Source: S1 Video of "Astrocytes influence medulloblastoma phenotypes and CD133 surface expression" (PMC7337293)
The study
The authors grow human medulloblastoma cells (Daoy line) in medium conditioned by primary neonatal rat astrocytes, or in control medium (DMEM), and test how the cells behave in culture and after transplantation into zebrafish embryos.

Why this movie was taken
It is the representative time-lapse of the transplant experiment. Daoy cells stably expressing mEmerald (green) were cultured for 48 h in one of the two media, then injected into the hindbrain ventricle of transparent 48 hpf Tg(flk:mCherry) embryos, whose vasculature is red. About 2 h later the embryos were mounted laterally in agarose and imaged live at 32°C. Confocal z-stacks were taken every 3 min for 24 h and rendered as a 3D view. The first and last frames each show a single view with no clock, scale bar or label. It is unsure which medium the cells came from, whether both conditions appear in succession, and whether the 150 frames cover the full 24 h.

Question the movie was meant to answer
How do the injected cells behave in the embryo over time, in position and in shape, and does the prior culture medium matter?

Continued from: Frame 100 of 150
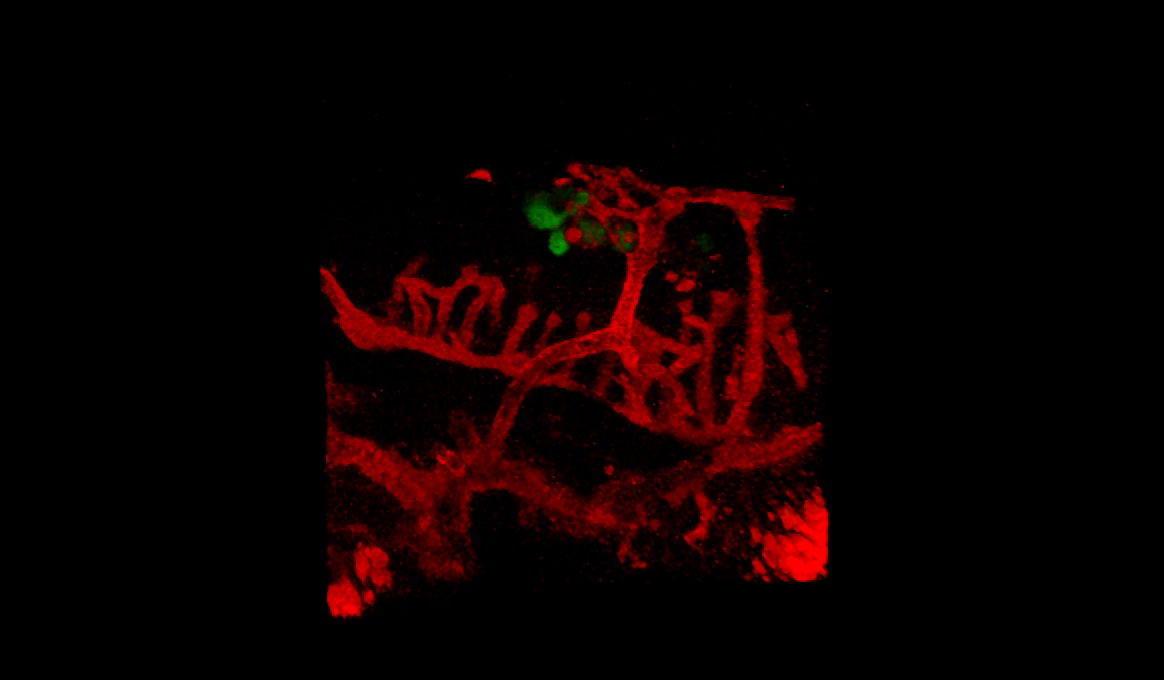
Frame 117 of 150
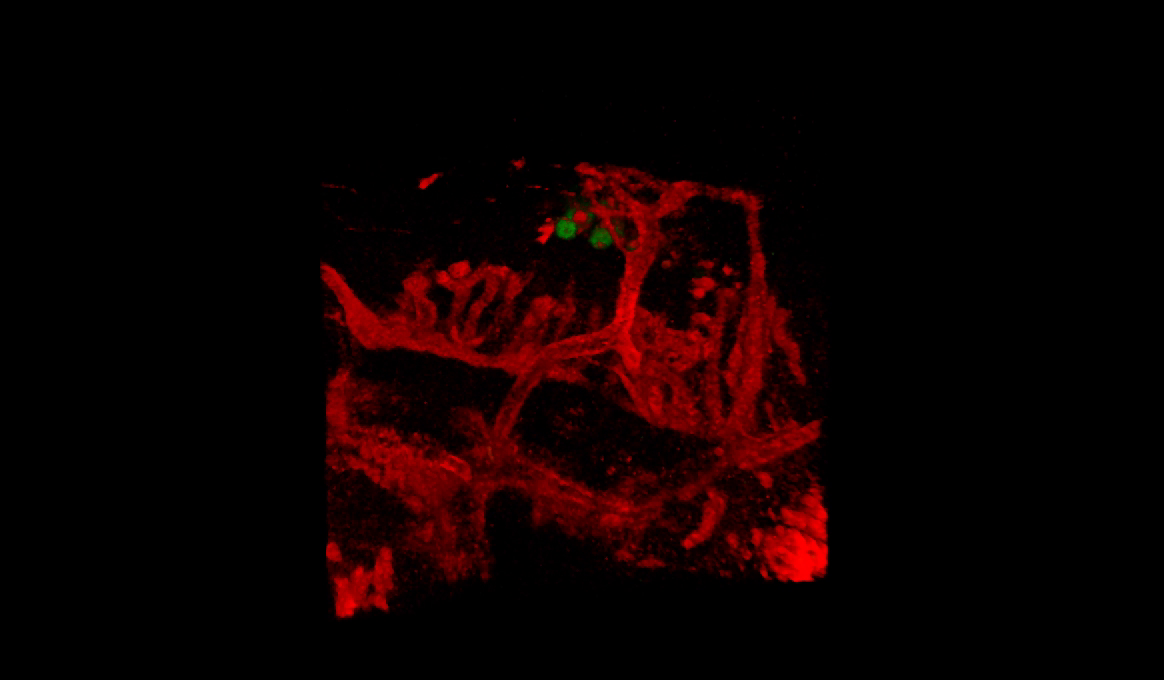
The graft draws out toward the broad vessel and dorsal plexus, and then much of its signal is lost abruptly. The large body's dim dorsal part fades while its bright part advances again and joins an arched band reaching toward the vascular plexus. Actin-driven spreading would fit, although neighbouring cells could overlap in projection. The ventral cell and another beside the plexus stay compact and round, so behaviour differs within the graft. The perivascular tumour cell dims, recovers and slides about half a cell width ventrally along the broad vessel, which argues against completed engulfment at that dip.

The arch then largely disappears in one frame, leaving two bright rounded cells and faint signal between them, and the perivascular cell fades too. The dorsal vessels shorten and the central vessels change appearance at the same moment, so a tilt or depth shift probably explains much of the loss. Retraction, death or uptake cannot be excluded. The new central vessel detail is likewise too abrupt to count as growth.

mCherry-bright cells repeatedly enter and leave the cleft, and another reaches the cluster's outer edge, consistent with macrophage-like surveillance.

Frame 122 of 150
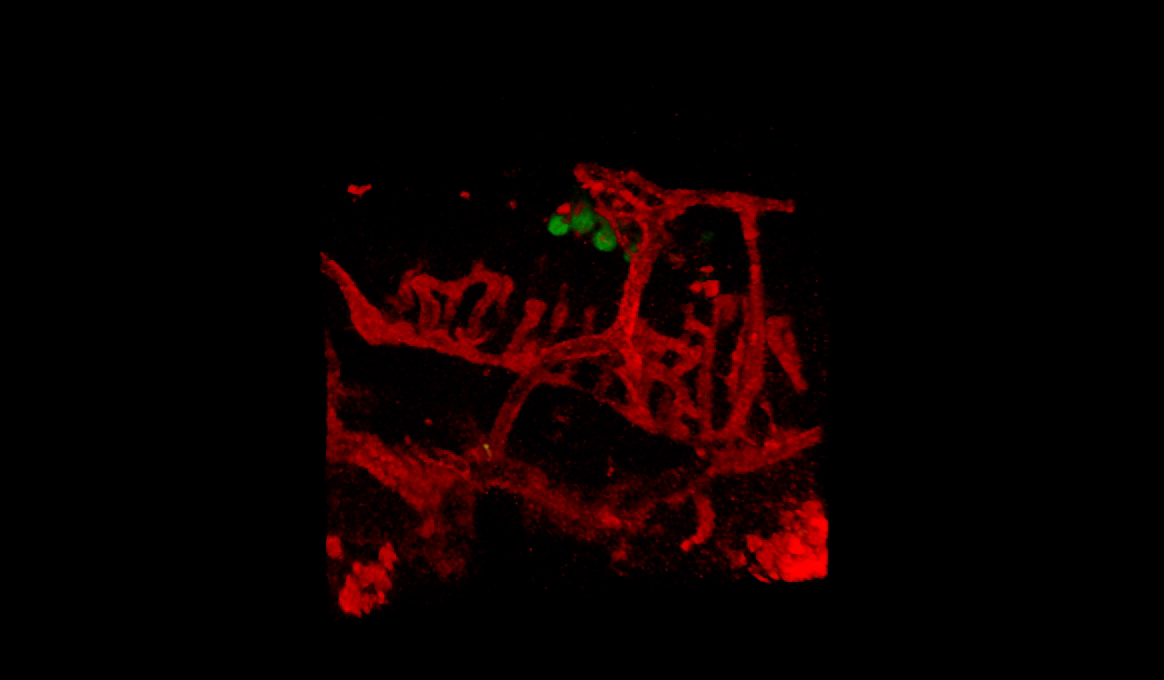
The tumour cells have survived the apparent loss. Their mEmerald signal returns within a few frames, while the dorsal vessel lengthens again and gaps reappear between the central vessels. That joint recovery points to a depth or tilt change rather than death or uptake, and the sharper vessels are not new growth. The perivascular tumour cell also reappears at once, as a small body a little farther ventrally along the broad vessel, continuing its earlier slide. A faint outlying tumour signal between the broad and tall vessels returns weakly.

The arch now resolves into three rounded, touching cells. I probably overstated single-cell spreading: neighbouring cells may have contributed much of it. None visibly invades.

The mCherry-bright cells keep moving. One overlaps the outer tumour cell, briefly breaking up its outline, then withdraws and leaves it intact; the cleft body disappears, and one is soon back between the outer and middle cells. Another, repeatedly changing shape, travels away along the brain. Brief contacts without lasting mEmerald loss again fit macrophage-like surveillance, not engulfment.

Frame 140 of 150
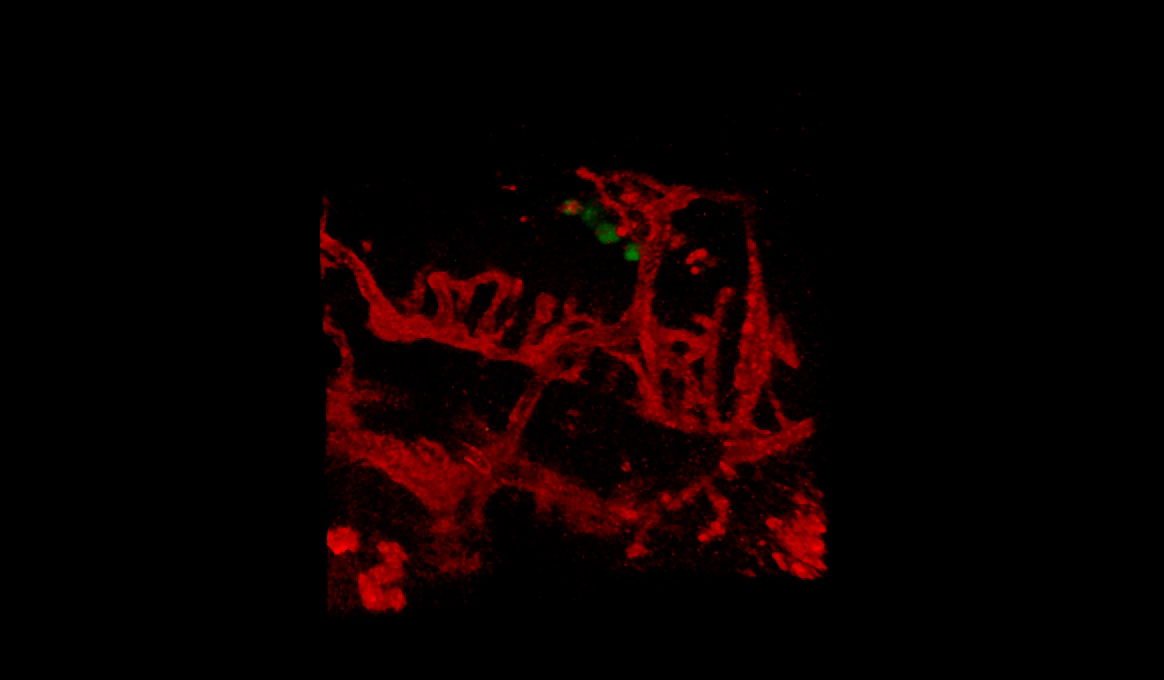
The tumour cells spread out from a packed cluster into a loose chain, and the outermost may now be under attack. The outer cell swings dorsally by about its own width within a few frames, against nearly still vessels, and lines up with its neighbours toward the broad vessel. There the perivascular tumour cell, smaller and partly hidden in the previous frames, becomes a compact rounded body as it comes clear of the vessel. The chain probably reflects weak adhesion or alignment along a surface; no cell shows an invasive process.

One mCherry-bright cell passes along the chain and lingers near the broad vessel. Later another meets the outer cell, which loses about four fifths of its mEmerald within seven frames while mCherry overlapping it rises several-fold. This loss starts before the latest head shift, while the cells nearer the vessel keep their signal, so killing or uptake by a macrophage-like cell is more plausible than in earlier brief contacts. Overlap in depth remains possible, because the next cell in the chain also dims. In other embryos macrophages rapidly engulf some human grafts (PMC11063059), but not every tumour line is eaten (PMC5124743).

The final shift also shortens the dorsal vessel and brings others into view, so those changes are not remodelling.

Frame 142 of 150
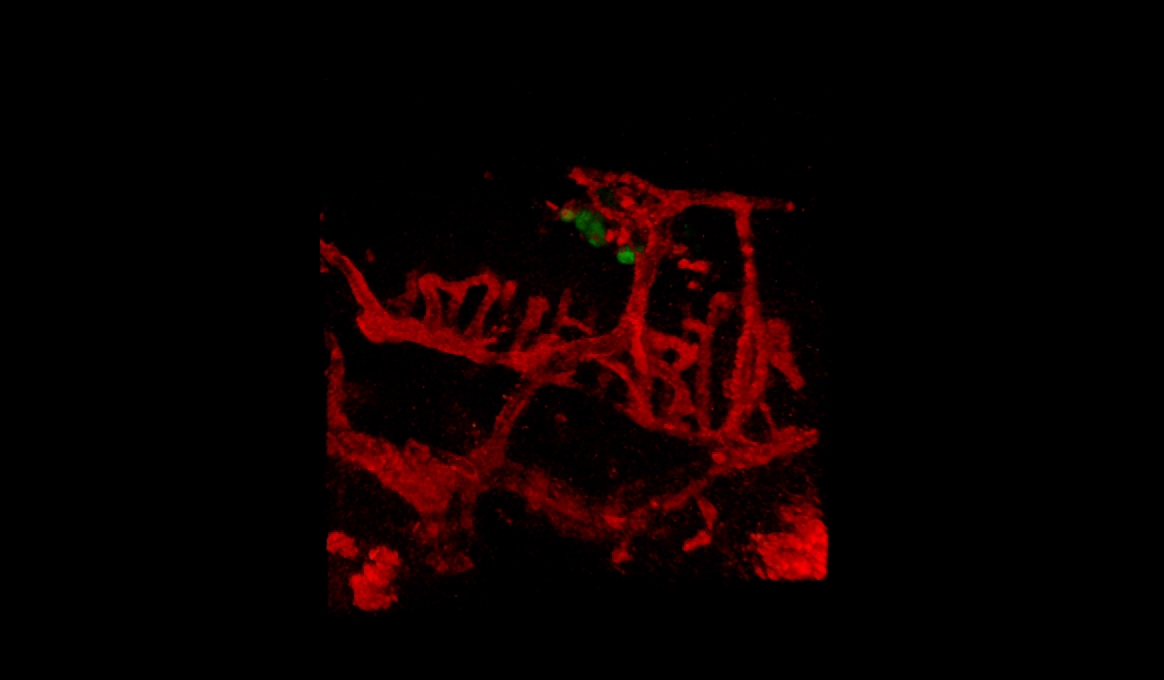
The tumour chain holds together while the head tilts back, and its outermost cell still looks compromised. The two middle cells and the one beside the broad vessel regain mEmerald as the dorsal vessel lengthens and rejoins the tall vessel, so their earlier dimming was mostly a depth effect. The outer cell stays small with mixed signal, which strengthens the case for uptake or damage by a macrophage-like cell, though overlap in depth remains possible.

Small mCherry-bright bodies gather beside that outer cell, ending as a short streak at its edge, and two now sit in the gap nearer the broad vessel. Others beyond the vessel change shape, consistent with continued patrolling.

All tumour cells shift roughly with the vessels, so none is visibly migrating. Faint tumour signals between the broad and tall vessels and within the dorsal plexus probably reappear with the tilt, which also separates parallel channels in the tall vessel. The ventral hooked vessel develops a thin waist, too abruptly to call regression.

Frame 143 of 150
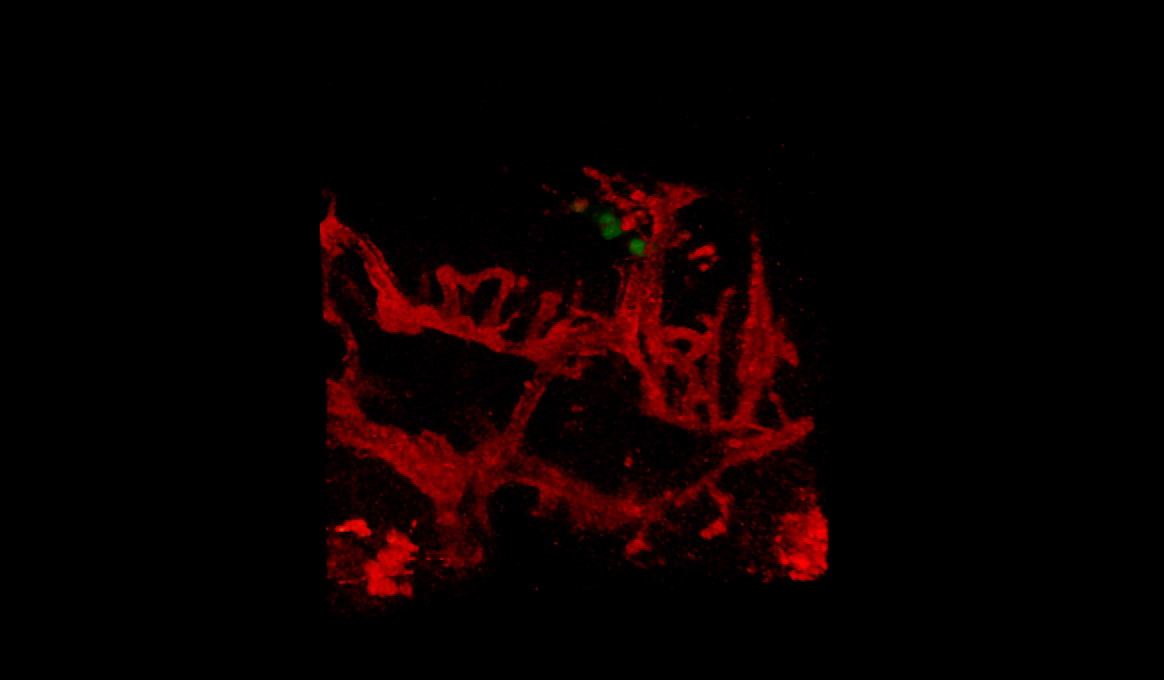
The embryo's head moves again and carries the graft with it, so the tumour cells are not migrating. The outer cell, the middle cells and the one beside the broad vessel all shift by about as much as the central vessel loops, and horizontal tearing in the bright ventral tissue suggests movement during the scan itself, perhaps a twitch.

The dorsal vessel and the top of the tall vessel vanish together, so they have probably left the imaged volume rather than regressed. Depth likewise probably explains why one middle tumour cell fades almost completely and its neighbours dim. The outer cell, now small and mostly mCherry-bright, remains compatible with uptake by a macrophage-like cell, but this frame adds little proof.

The mCherry-bright bodies stay in the gap between the middle cells and the broad vessel, and those beyond the vessel largely keep their grouping. The broad vessel's separated strands and a clearer thin branch on the central trunk appear too abruptly to be growth.

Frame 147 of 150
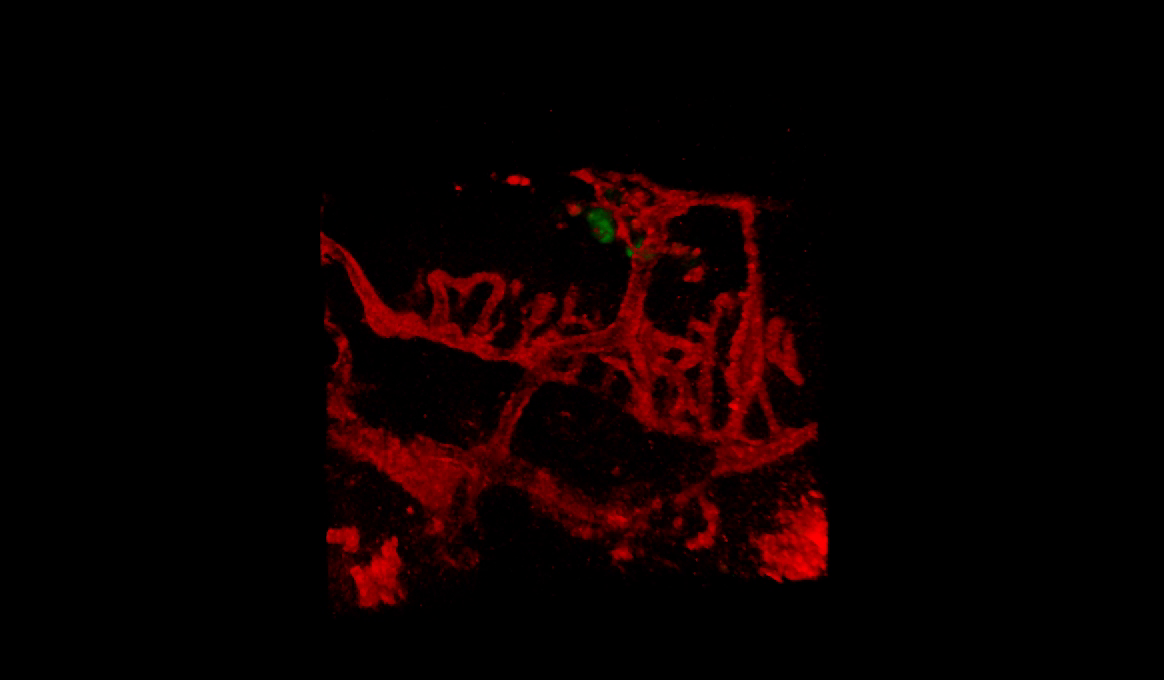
The outer tumour cell now keeps almost no visible mEmerald, leaving a small, mainly mCherry-bright body. Because its larger neighbour stays bright, uptake by a macrophage-like cell gains support over a depth effect, though digestion is not shown. That neighbour holds its shape with an mCherry spot over it. The cell beside the broad vessel changes from a compact body to a patch spanning the vessel, then to pieces crossed by mCherry. Wrapping or breakup is possible, but rotation behind the vessel would look similar.

A bright mCherry body appears dorsally beyond the outer cell, probably entering the volume, then moves toward the graft as a lobed pair. Beyond the broad vessel, another rounds up, elongates again and moves ventrally, consistent with continuing patrol.

The dorsal vessel reconnects, breaks and reconnects with the tall vessel, so the head is still rocking. The broad vessel's quick return to one column confirms that its separated strands were not remodelling. No tumour cell visibly invades.

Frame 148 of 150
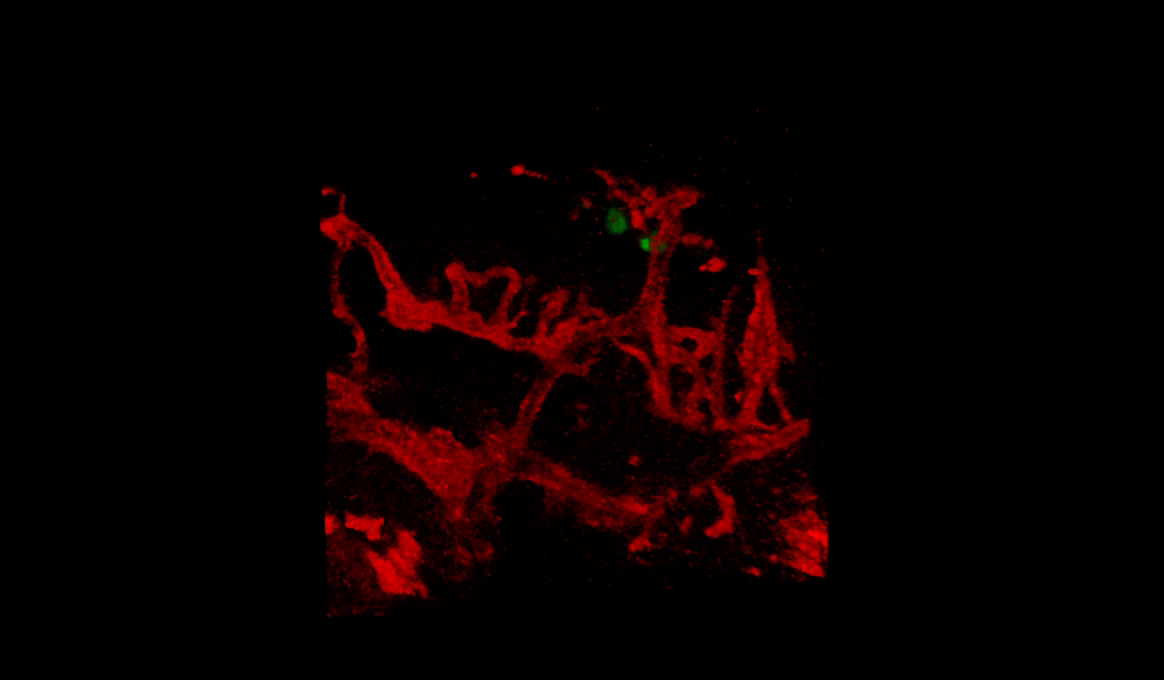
The embryo's head shifts and tilts again, carrying the graft passively. The large tumour cell moves as far as the dorsal plexus beside it but only about two thirds as far as the central vessel loops, as expected when structures at different depths rotate. The tall vessel loses its top together with the dorsal vessel. These vessels have probably left the imaged volume rather than regressed, and the slender vessel now joined to the far end of the trunk came into view rather than grew.

The large tumour body loses its upper part and looks rounder, and the mCherry spot over it is no longer distinct. Because the dorsal vessel vanishes with it, that part was probably a neighbouring cell leaving the volume, so neither change says much about contact or uptake. Beside the broad vessel, mEmerald gathers into a compact body with a fainter part next to it, so the breakup I suggested now looks less likely than rotation. The outer cell leaves only faint mCherry specks; the tilt makes this weak evidence for clearance.

The dorsal lobed pair becomes a rounded body with a thin tail toward the graft and lags behind the tissue's shift. A macrophage-like cell retracting its rear would fit, but tilt would too.

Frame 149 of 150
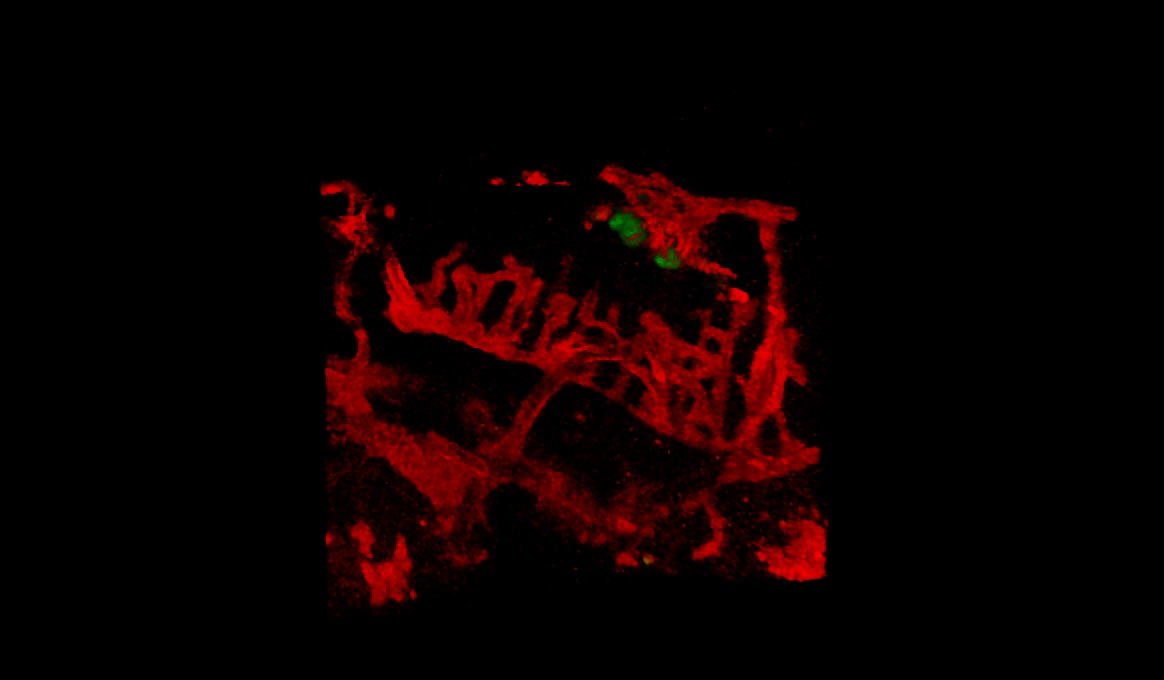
The embryo's head tilts sharply again, and the graft rides along rather than migrating. The tumour cell beside the broad vessel moves about twice as far as the large body, widening their spacing by about 40% in one frame; the plexus beside it shifts as far, so shear between depths explains this better than crawling. The dorsal vessel rejoins the tall vessel, the broad vessel's link to the central network vanishes and a dense set of central loops appears, all too abruptly for regression or angiogenesis. If the broad vessel lies on the near side and has left the imaged volume, its loss would explain why the tumour cell beside it now looks whole, as a compact, notched body. That further weakens the breakup I suggested earlier.

The large tumour body doubles in area and becomes two-lobed, with an mCherry streak across it. Its second lobe sits where a middle chain cell faded from view, so two overlapping tumour cells are the likelier reading; a macrophage-like cell lying between or over them remains possible. At the outer cell's former place, an mCherry body with a trace of mEmerald returns, compatible with uptake but not complete clearance.

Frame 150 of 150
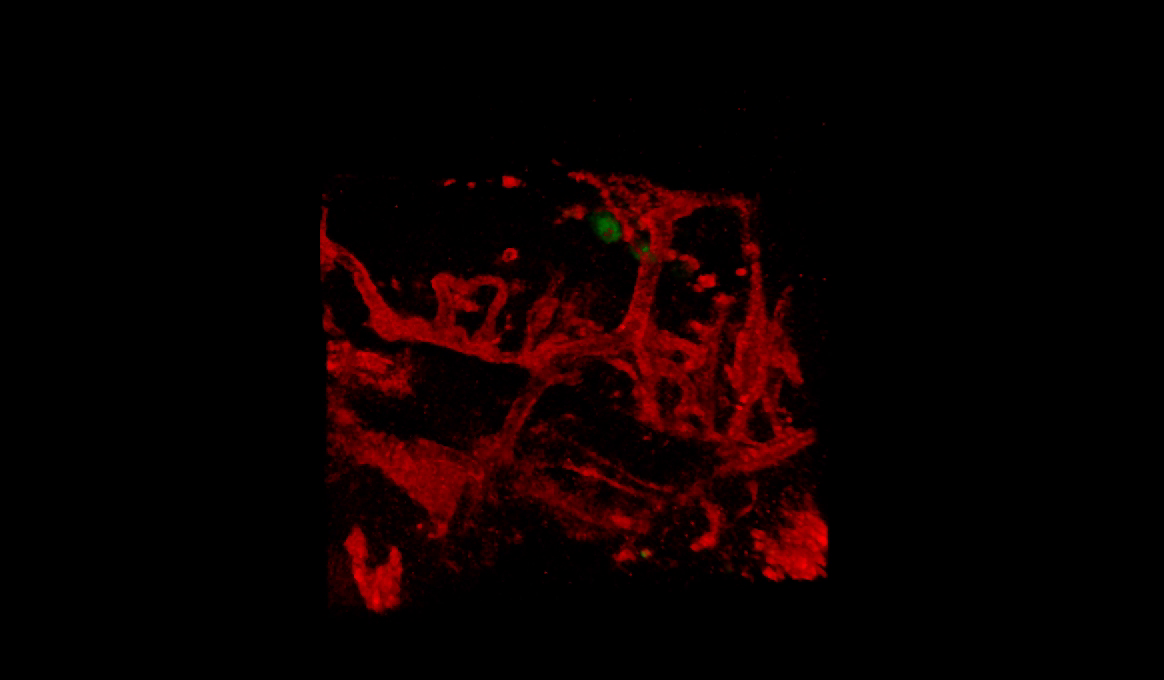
The head tilts back and carries the graft with it: both remaining tumour signals shift in the same general direction as the vessels. The broad vessel regains its links to the central and dorsal vessels, while central loops and the slender dorsal branch drop out, so neither change is growth or regression. The tumour cell beside the broad vessel shrinks to a dim patch as that vessel reappears, more likely a depth effect than sudden death.

The large tumour body is again a single shape with an mCherry spot over it. Its size has risen and fallen with the tilt in recent frames, which fits a second cell slipping out of view; macrophage-like contact or uptake remains unproven. At the outer cell's former place, mCherry persists without clear mEmerald, compatible with clearance. A new mCherry ring could be a vacuolated host cell or a vessel in cross-section.

Across the movie, tumour cells loosened, several shifted one to two cell widths toward the broad vessel, and much of their signal was lost, without proven invasion of tissue. Without a visible comparison, the effect of the culture medium cannot be judged.

